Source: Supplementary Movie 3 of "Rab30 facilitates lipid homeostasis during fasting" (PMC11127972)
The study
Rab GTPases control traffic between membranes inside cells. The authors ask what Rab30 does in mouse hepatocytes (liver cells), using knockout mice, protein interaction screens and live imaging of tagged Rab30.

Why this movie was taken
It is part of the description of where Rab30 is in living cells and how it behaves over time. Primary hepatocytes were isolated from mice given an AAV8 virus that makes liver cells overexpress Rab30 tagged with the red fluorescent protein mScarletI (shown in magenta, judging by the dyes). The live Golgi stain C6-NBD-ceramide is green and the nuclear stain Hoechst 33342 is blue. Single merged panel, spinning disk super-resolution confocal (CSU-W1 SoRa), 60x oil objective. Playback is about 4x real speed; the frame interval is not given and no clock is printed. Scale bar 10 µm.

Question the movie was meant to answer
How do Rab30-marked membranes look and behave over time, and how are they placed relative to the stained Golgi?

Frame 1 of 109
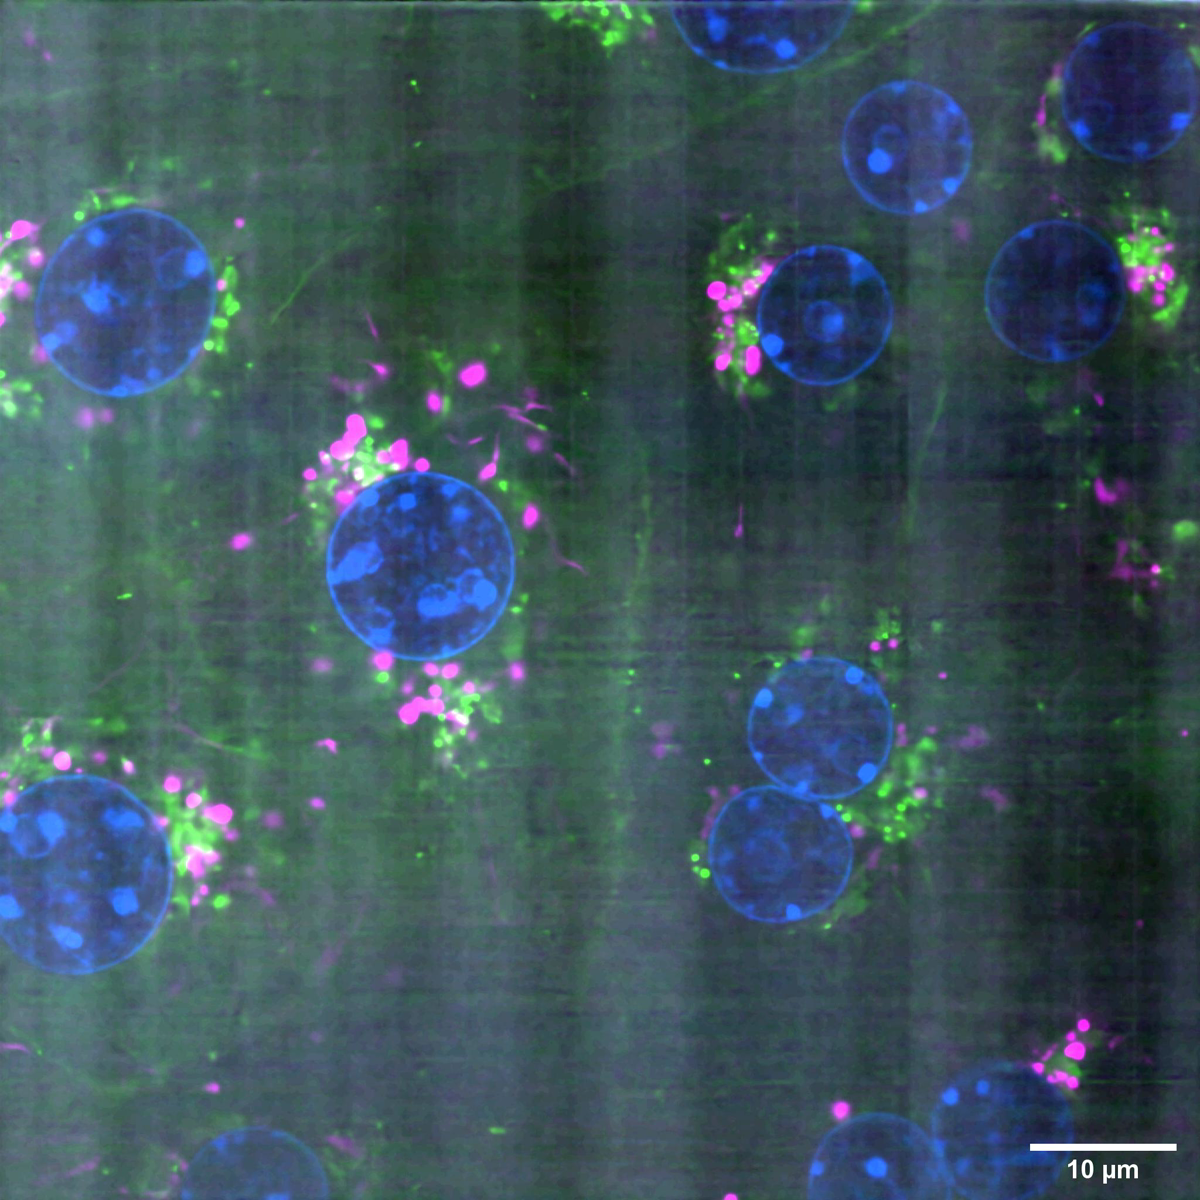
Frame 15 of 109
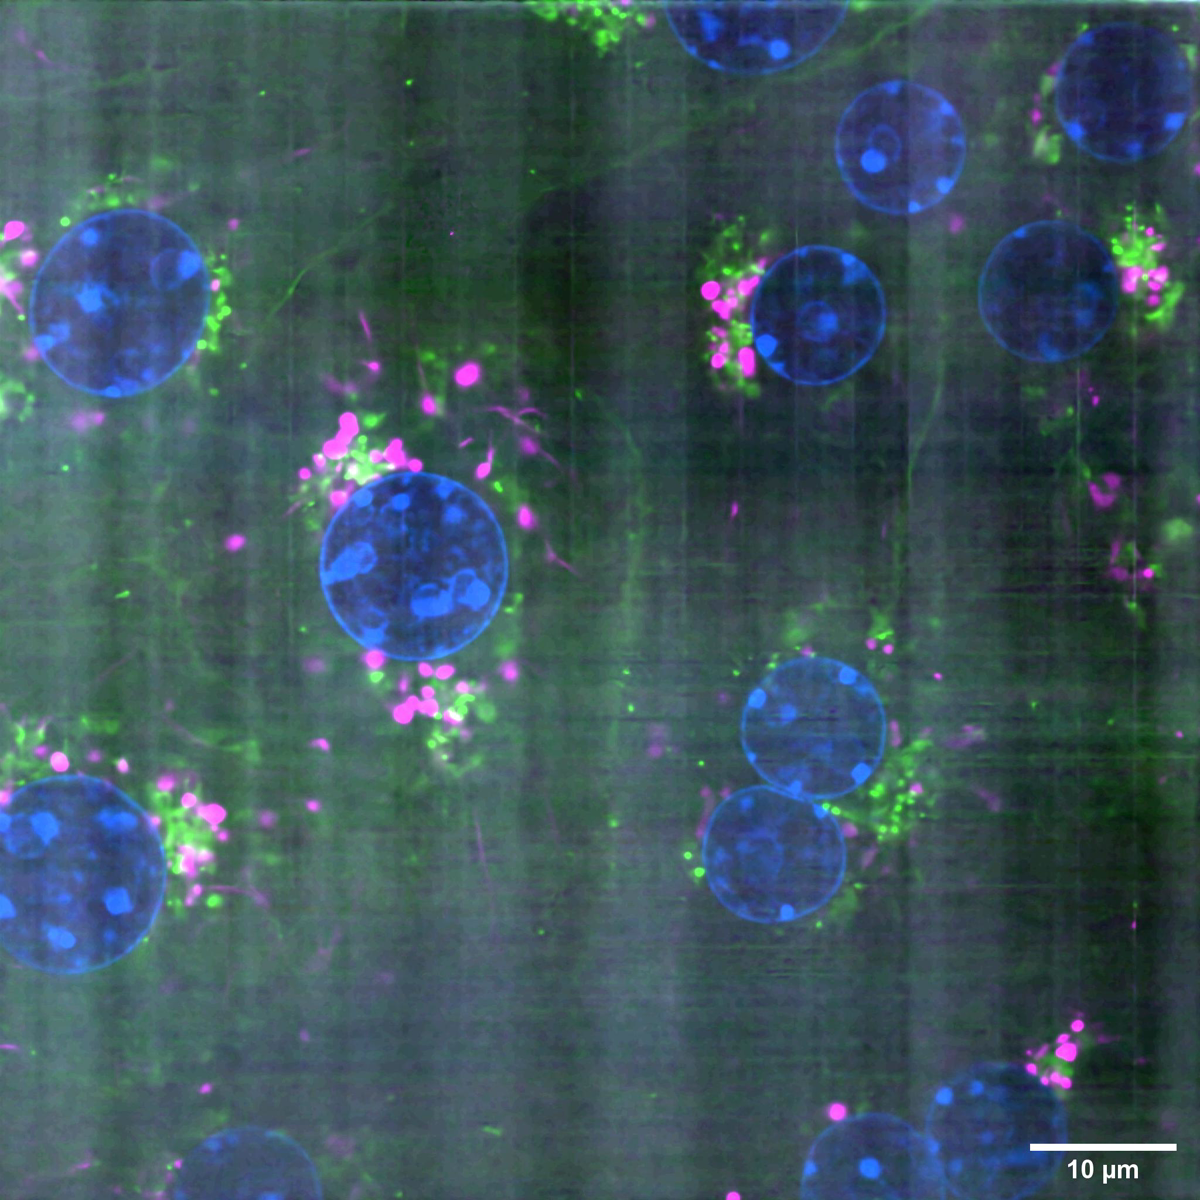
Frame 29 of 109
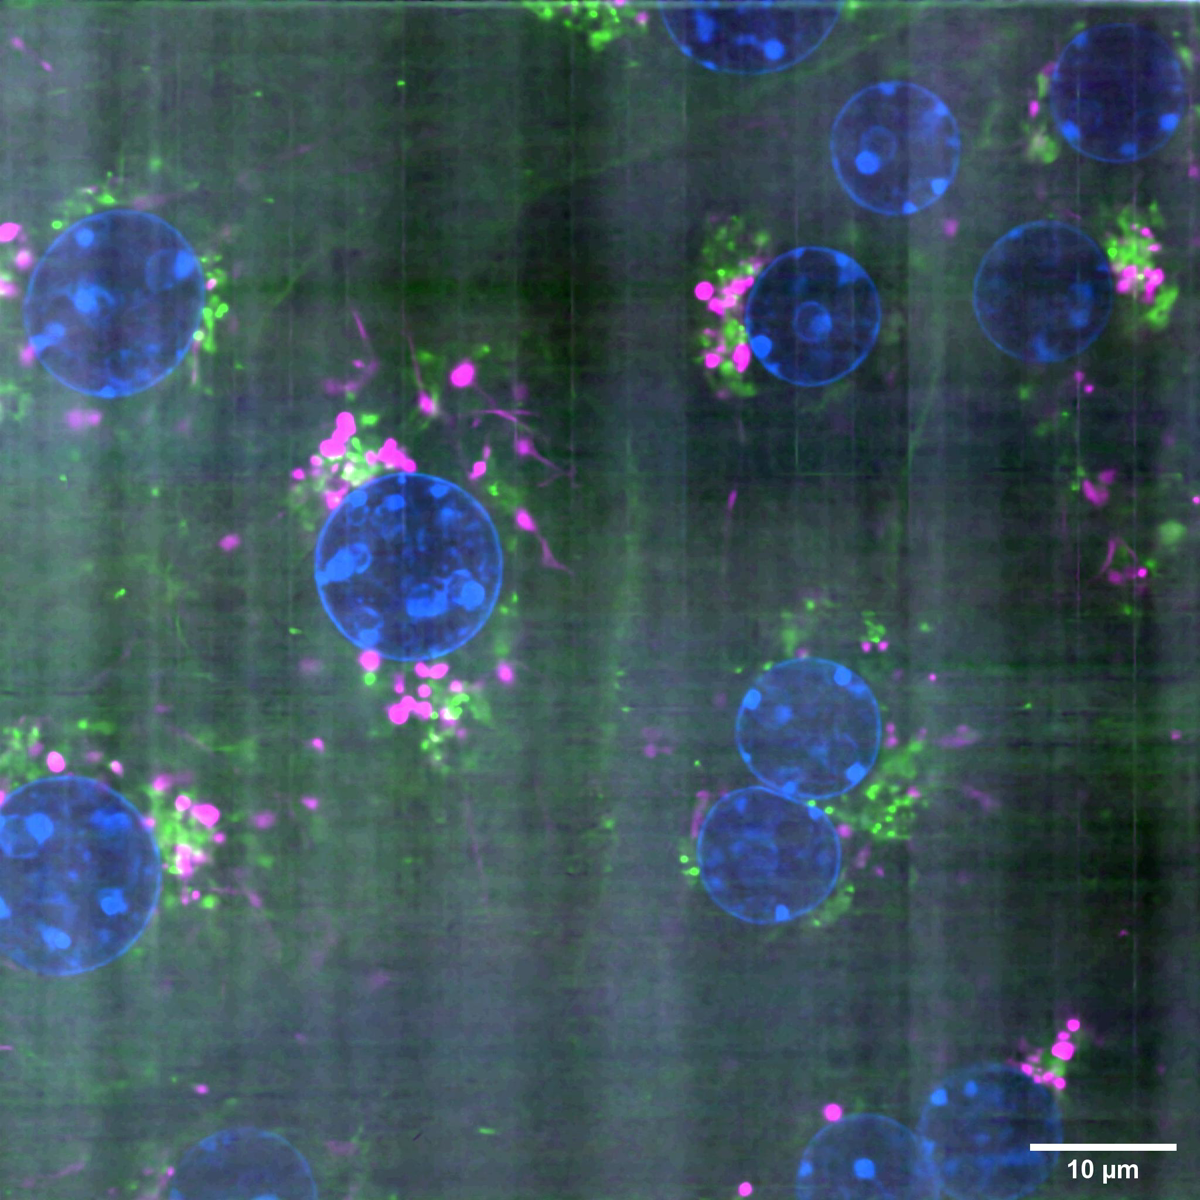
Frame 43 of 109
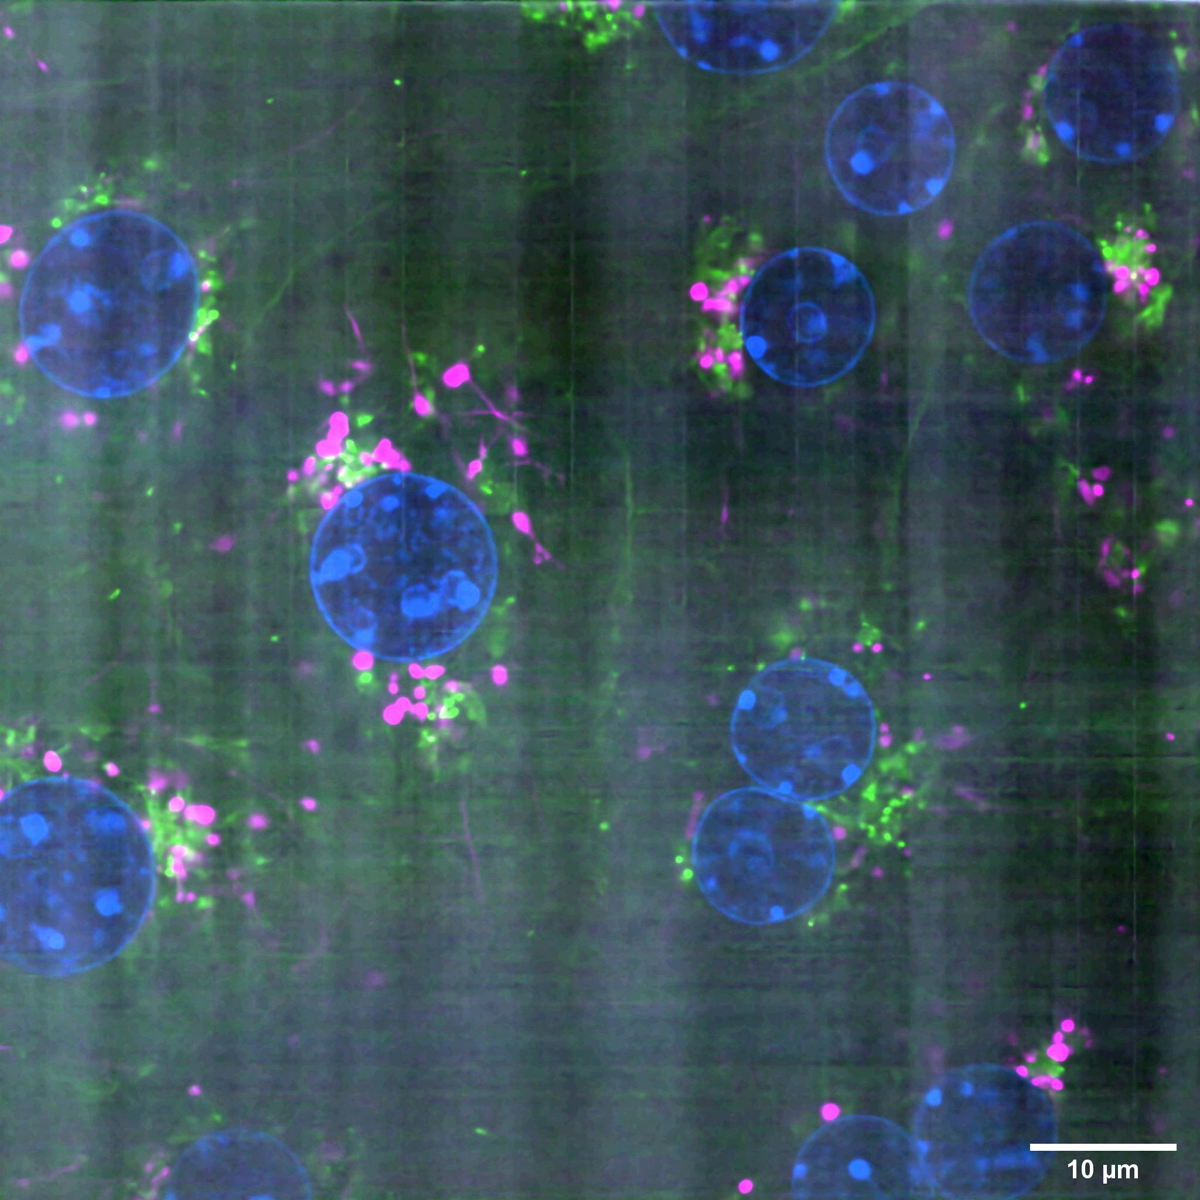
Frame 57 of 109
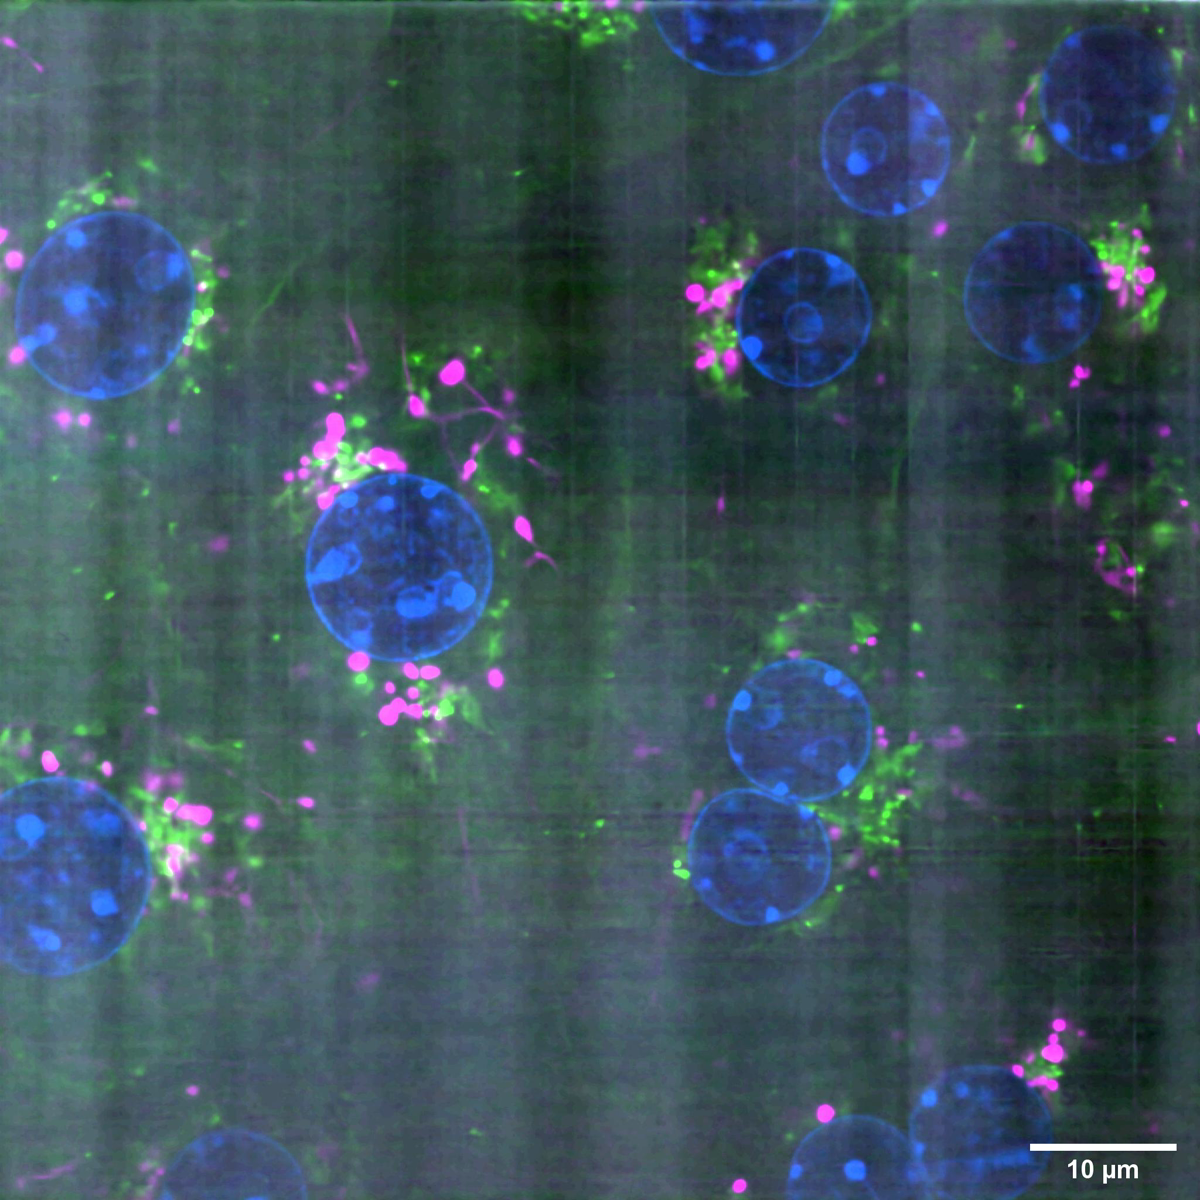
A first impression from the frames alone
A Rab30 tubule draws a ceramide-bright bead back to its parent body. Seen, as measured in the notes: a tubule about 3 µm long lets go of a far Rab30 body, keeps a ceramide-bright bead at its free tip, and shortens until the bead lies on the parent body, a return of about 2.5 µm. Inference: the tubule may tether and retrieve a ceramide-rich Golgi element, or the bead may be its own lipid-sorted tip. This is the clearest coupled movement of the two labels. It is one event, and contact cannot be told from fusion.

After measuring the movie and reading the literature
Bright lipid bead rides a shrinking Rab30 tubule
Once in one living mouse liver cell, a bright ceramide-stained bead travelled about 3 micrometres on the free end of a thin, shortening Rab30-coated tubule from beside one Rab30 body to another, but nothing shows that the bead was being returned to where it came from.

Rab30 sits on round bodies and thin tubules beside the ceramide-stained Golgi of mouse hepatocytes. The first reader saw one tubule release a far body and carry a ceramide-bright bead back to its parent. The movement is real, but it is one event: 1 of 9 directed bead runs in this movie and 0 of 37 in Movie 2, all viewed. Movie 1 lacks the green label. The tests that would show cause, namely Rab30 mutants, motor inhibition, volume imaging and a protein Golgi marker, cannot be run here.

What is seen. In the far upper-left cell a sharp green bead 0.34-0.48 µm wide lies on the free end of a magenta line and travels 2.9 µm, nearly straight, over frames 9-24 at 0.19 µm per frame after drift removal. Bead and red end stay within about 0.5 µm while the line shortens, though the gap is uneven (0.33 ± 0.18 µm) and closes near the upper body. Drift, channel delay and repeated frames cannot produce this. Faint red at the bead may be crosstalk, since isolated green beads show it too.

What came before. In frames 5-8 a fainter green spot already moves, starting at or just past the lower body. So the bead comes from the lower side, and 'return', 'parent' and 'retrieve' are unsupported. I first took the early red signal, brightest at the lower end, as a tubule handed from the lower to the upper body. A focus test went against that: all parts of the tubule brighten together at frame 6, its middle is blurred before, and its summed signal doubles in one frame, while a neighbouring ball keeps its width. The tubule therefore changed depth, and which body it grew from cannot be told.

The safest account is that a tubule spanning two Rab30 bodies came free below and was drawn into the upper one, with a ceramide-rich element on its free end (about 65%). An independent bead moving along the same track is the main rival, as most directed beads move without Rab30. Pulling force, tethering and fusion are untested, and the upper body reaches the image edge by frame 25.

The paper claims in general that Rab30 membranes interact with and bud from the ceramide-stained Golgi, and Fig. 2e shows Rab30 protraction alone. I found no mention of this event in the text or supplement passages read. Nearest among papers opened are two-ended ER-to-Golgi carriers and vesicles docking on endosomal tubules. Only the label pair is new, in one example, among open papers searched.

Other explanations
1. Retraction of a tubule rooted in the upper body, fetching or returning the bead (first reader). Compatible with the lead reading and not excluded: the late frames fit it. AGAINST 'return': the bead is first seen at the lower body, never leaving the upper. Rooted in the upper body: about 40%; bead truly returning to its source: about 10%.
2. Handover: the tubule grew from the lower body and was passed to the upper. FOR: red is brightest at the lower end in frames 4-5. AGAINST: simultaneous brightening of all segments at frame 6 and broad, blurred signal before it point to focus, not growth. About 25%. Rivals 1 and 2 are the two sub-cases of the lead reading.
3. An independent ceramide bead on the same track, near the tip by chance or pushing it. FOR: most directed beads in both movies move with no Rab30 line; the gap is not constant. AGAINST: gap at most about 0.5 µm while the tubule shortens in step. About 25%.
4. Crosstalk, channel lag, drift or codec. Crosstalk makes faint red at a bead, not a saturated green bead beyond a red line; lag is at most about 0.2 µm; drift is about ten times slower. Under 3%.
5. The bead is not Golgi (lipid droplet, lysosome, autofluorescent granule). Not excluded; affects identity, not motion.

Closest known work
Nearest: PMC4021352 (opened): ER-to-Golgi carriers with polarised domains, cargo towards the Golgi and COPI on the retrograde side, maintained by microtubule motors. Same: two markers at opposite ends of one carrier. Differs: other markers and pathway; polarity scored in fixed cells.
PMC9359993 (opened): two-colour kiss-and-run of Rab5, Rab10 and Rab11 vesicles on tubular SNX1 endosomes. Same: vesicle-on-tubule contact. Differs: compartments; passages read show no tubule carrying a vesicle.
PMC11127972 (opened): same material; Rab30 protraction and budding; no bead on a tip.
PMC13408501 (opened): tubular and pearled carriers from TGN/recycling endosomes; no ceramide bead in passages read. It cites Zulkefli 2021 on Rab30 retrograde traffic (title only, not read).
PMC7039206 (opened): Rab30 strongly co-rerouted with TPD54 vesicles; no tubule-tip behaviour.
PMC4714835 (not opened, abstract only): Rab30 on pathogen-containing autophagosomes.
Left as new: one example of the Rab30 and ceramide label pair on one shortening tubule.

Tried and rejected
- My first reading, a handover from a tubule born at the lower body, was favoured until the focus test showed all segments brightening together; it is now only a sub-case.
- My earlier use of near-constant integrated red as evidence of translation: weakened, since the signal doubled between frames 5 and 6, as a depth change would give.
- Bead-at-tubule-end enrichment: 15.2% against 10.4% after random shifts (main), 14.7% against 11.4% (Movie 2). Not used: the detector missed the known event in frames 13 and 17, and clustering near the Golgi could give the excess.
- Upper body centroid latched onto the clipped cluster at the image edge; not used.
- The other 8 main runs and all 37 Movie 2 runs were viewed; several lie beside Rab30 bodies, none is a bead on a shortening tubule. The tracker needs sharp beads moving over 20 px, so it misses blurred or short cases.
- The central cell is not the site.

